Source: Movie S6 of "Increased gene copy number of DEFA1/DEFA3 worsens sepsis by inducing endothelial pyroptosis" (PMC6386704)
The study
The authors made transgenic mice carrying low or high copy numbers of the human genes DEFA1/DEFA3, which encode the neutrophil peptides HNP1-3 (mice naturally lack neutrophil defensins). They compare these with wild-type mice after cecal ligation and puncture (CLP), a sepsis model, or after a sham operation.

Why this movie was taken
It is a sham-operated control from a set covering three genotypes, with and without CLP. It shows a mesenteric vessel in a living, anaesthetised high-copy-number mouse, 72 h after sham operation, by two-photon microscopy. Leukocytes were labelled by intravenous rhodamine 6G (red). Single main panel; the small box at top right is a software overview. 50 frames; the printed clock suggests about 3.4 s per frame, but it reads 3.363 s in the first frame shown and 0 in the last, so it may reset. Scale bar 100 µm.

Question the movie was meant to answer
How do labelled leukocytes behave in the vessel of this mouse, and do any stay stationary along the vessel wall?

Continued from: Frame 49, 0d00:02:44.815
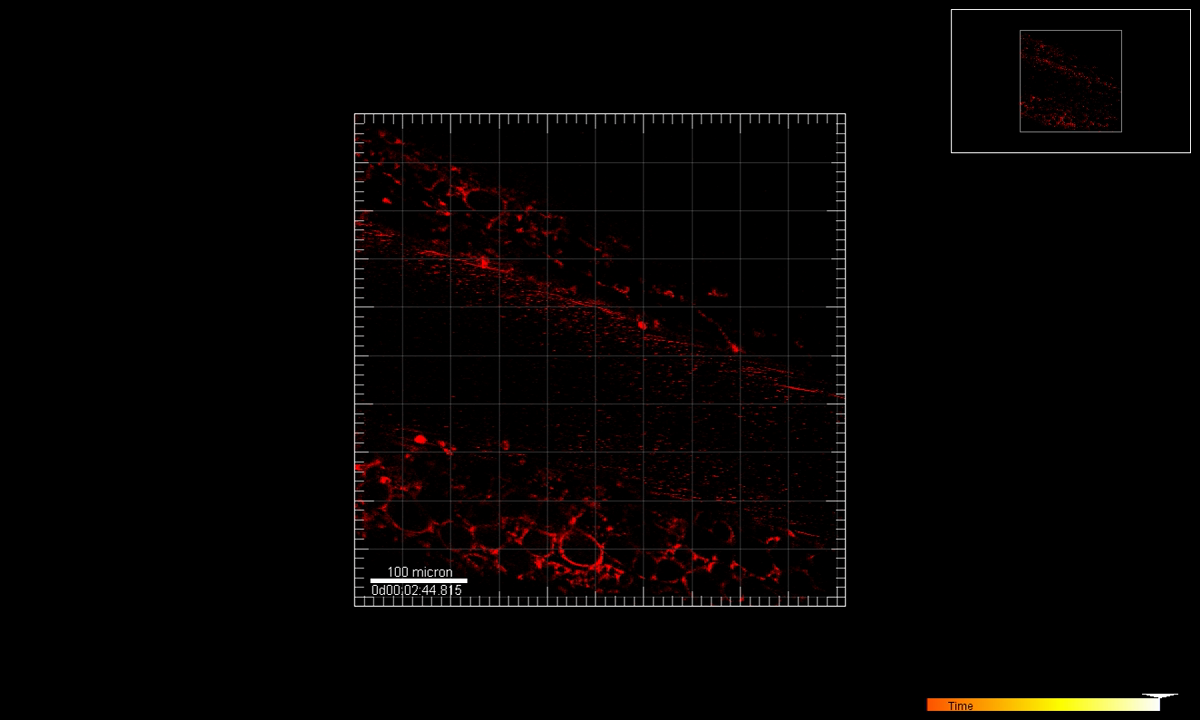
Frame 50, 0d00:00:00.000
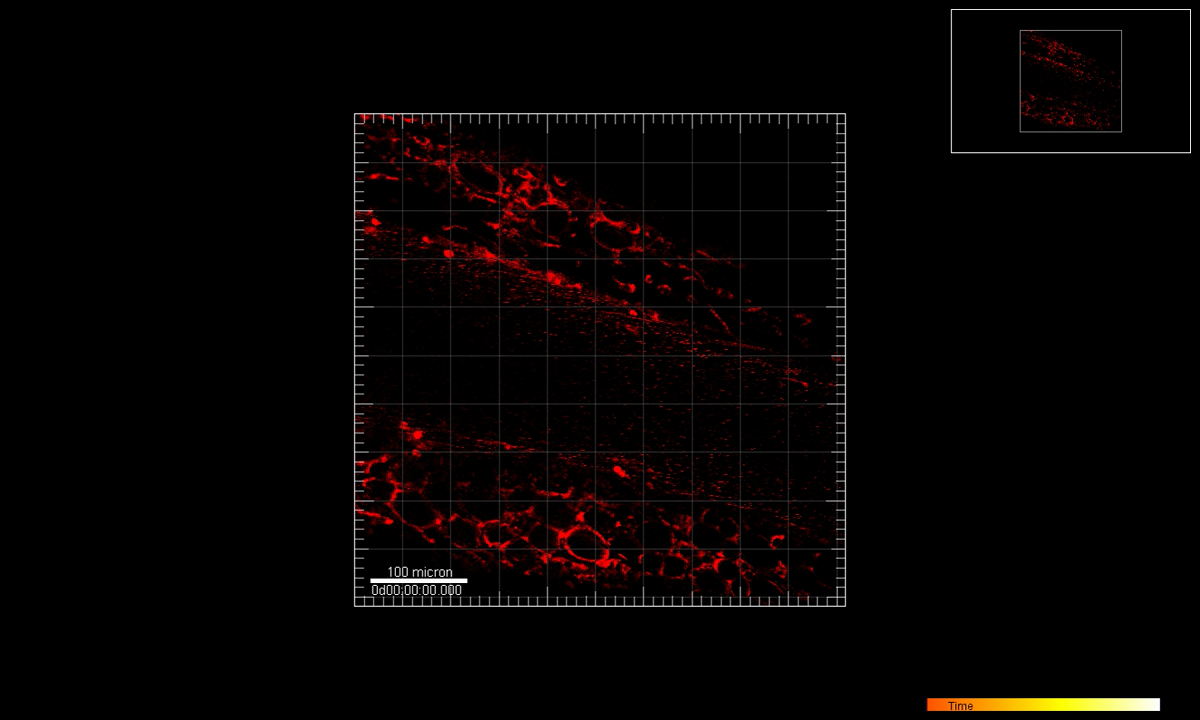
This frame probably shows the vessel at the start rather than after 165 s: its clock reads zero, and the fat shows more complete adipocyte outlines and lies several micrometres from its last position. Cell changes between these two frames therefore cannot be read as 3.4 s of rolling, and the fate of the leukocyte at the possible side-branch mouth stays unknown.

The order still helps. The diffuse wall patch is already present here, displaced by about the same small amount as a large adipocyte across the vessel, so it is fixed to the wall for the whole recording. That fits stained wall tissue or one leukocyte attached beforehand, not a new arrest. A compact cell occupies nearly the same upstream site on the facing wall at both ends, but that wall was almost clear at 104 s, so successive rollers explain it better.

Overall, sham surgery plus the transgene leaves leukocytes mostly rolling, with at most one candidate for stable adhesion. Without the other groups, this cannot isolate the transgene's effect.

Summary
Leukocytes marginate in a flowing mesenteric vessel, touch the endothelium, probably roll downstream and leave, and new arrivals replace them. In other venules, short-lived selectin bonds produce this rolling, and firm arrest needs chemokine-activated integrins. The movie shows the cell behaviour, not the molecules.

The scan at clock 0, probably the true start, already shows compact cells on both walls. The near-continuous row on the first wall at 3 s had broken up by 7 s. Numbers then swung from scan to scan: cells were sparse at 57 s and many at 61 s, the facing wall was almost clear at 104 s and repopulated by 108 s, and the first wall was nearly empty at 155 s and refilled at 161 s. These swings are no larger than independent arrivals would give. A downstream stretch of the first wall was occupied on many scans from 84 to 141 s but empty between them. Tentative matches give about 12–55 µm/s; on the facing wall, steps of 80–120 µm per scan (24–36 µm/s) are modestly commoner than chance. Rolling at about 60 µm/s is reported for resting mouse mesenteric veins, and 7 µm/s after LPS [PMC3919751]. One bright patch on the first wall stayed fixed from clock 0 to 165 s. The first wall's cell count roughly halved late on, but the fat beside it also dimmed by more than half, so focal drift may explain that fall.

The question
Most labelled leukocytes near the walls do not stay; they roll or travel close to the wall, with rapid turnover. A cell is followed by another within a few micrometres no more often than if the scans were in random order. The bright wall patch is the only compact structure that persists; fainter fixed smears along both walls look like stained tissue. The patch has a leukocyte-sized core and could be one adherent cell, but stained wall tissue remains possible. In the companion film of a septic high-copy mouse, dozens of compact bodies hold their place over 30 s, so this sham film differs clearly, although that section views the wall differently. Widespread firm adhesion is absent here, but zero adhesion is not proven, because 3.4 s scans and one thin optical section prevent reliable tracking. The genotype is inferred from the file number, and one sham animal cannot show what the transgene does.

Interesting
Leukocytes sometimes appear in pairs or small groups, as on the facing wall at 108 and 155 s, but close pairs are no commoner than expected by chance. The movie therefore gives no evidence that captured cells recruit others through PSGL-1 and L-selectin or through platelets. Confidence is moderate. Faster line scans with Ly6G and CD41 labels would test this better.

Rollers are seen more often at certain stretches, such as two downstream stretches of the first wall and one near the middle of the facing wall. These could be selectin-rich endothelium or local flow disturbance, or simply where the wall lies in the optical section. The facing wall's upstream site also carries a fixed smear, which adds to its apparent occupancy. Confidence is low. P-selectin labelling with flow mapping and z-stacks would help.

Several small bodies outside the first wall, some ring-like with dark centres, stay in a row from clock 0 to 165 s, brightening by mid-movie and dimming at the end, probably through focal drift. They may be perivascular macrophages, mast cells, emigrated leukocytes or capillary profiles. I am fairly sure they are stationary, unsure of identity. CD206, avidin, CD31 and Ly6G labelling with z-stacks would separate these.

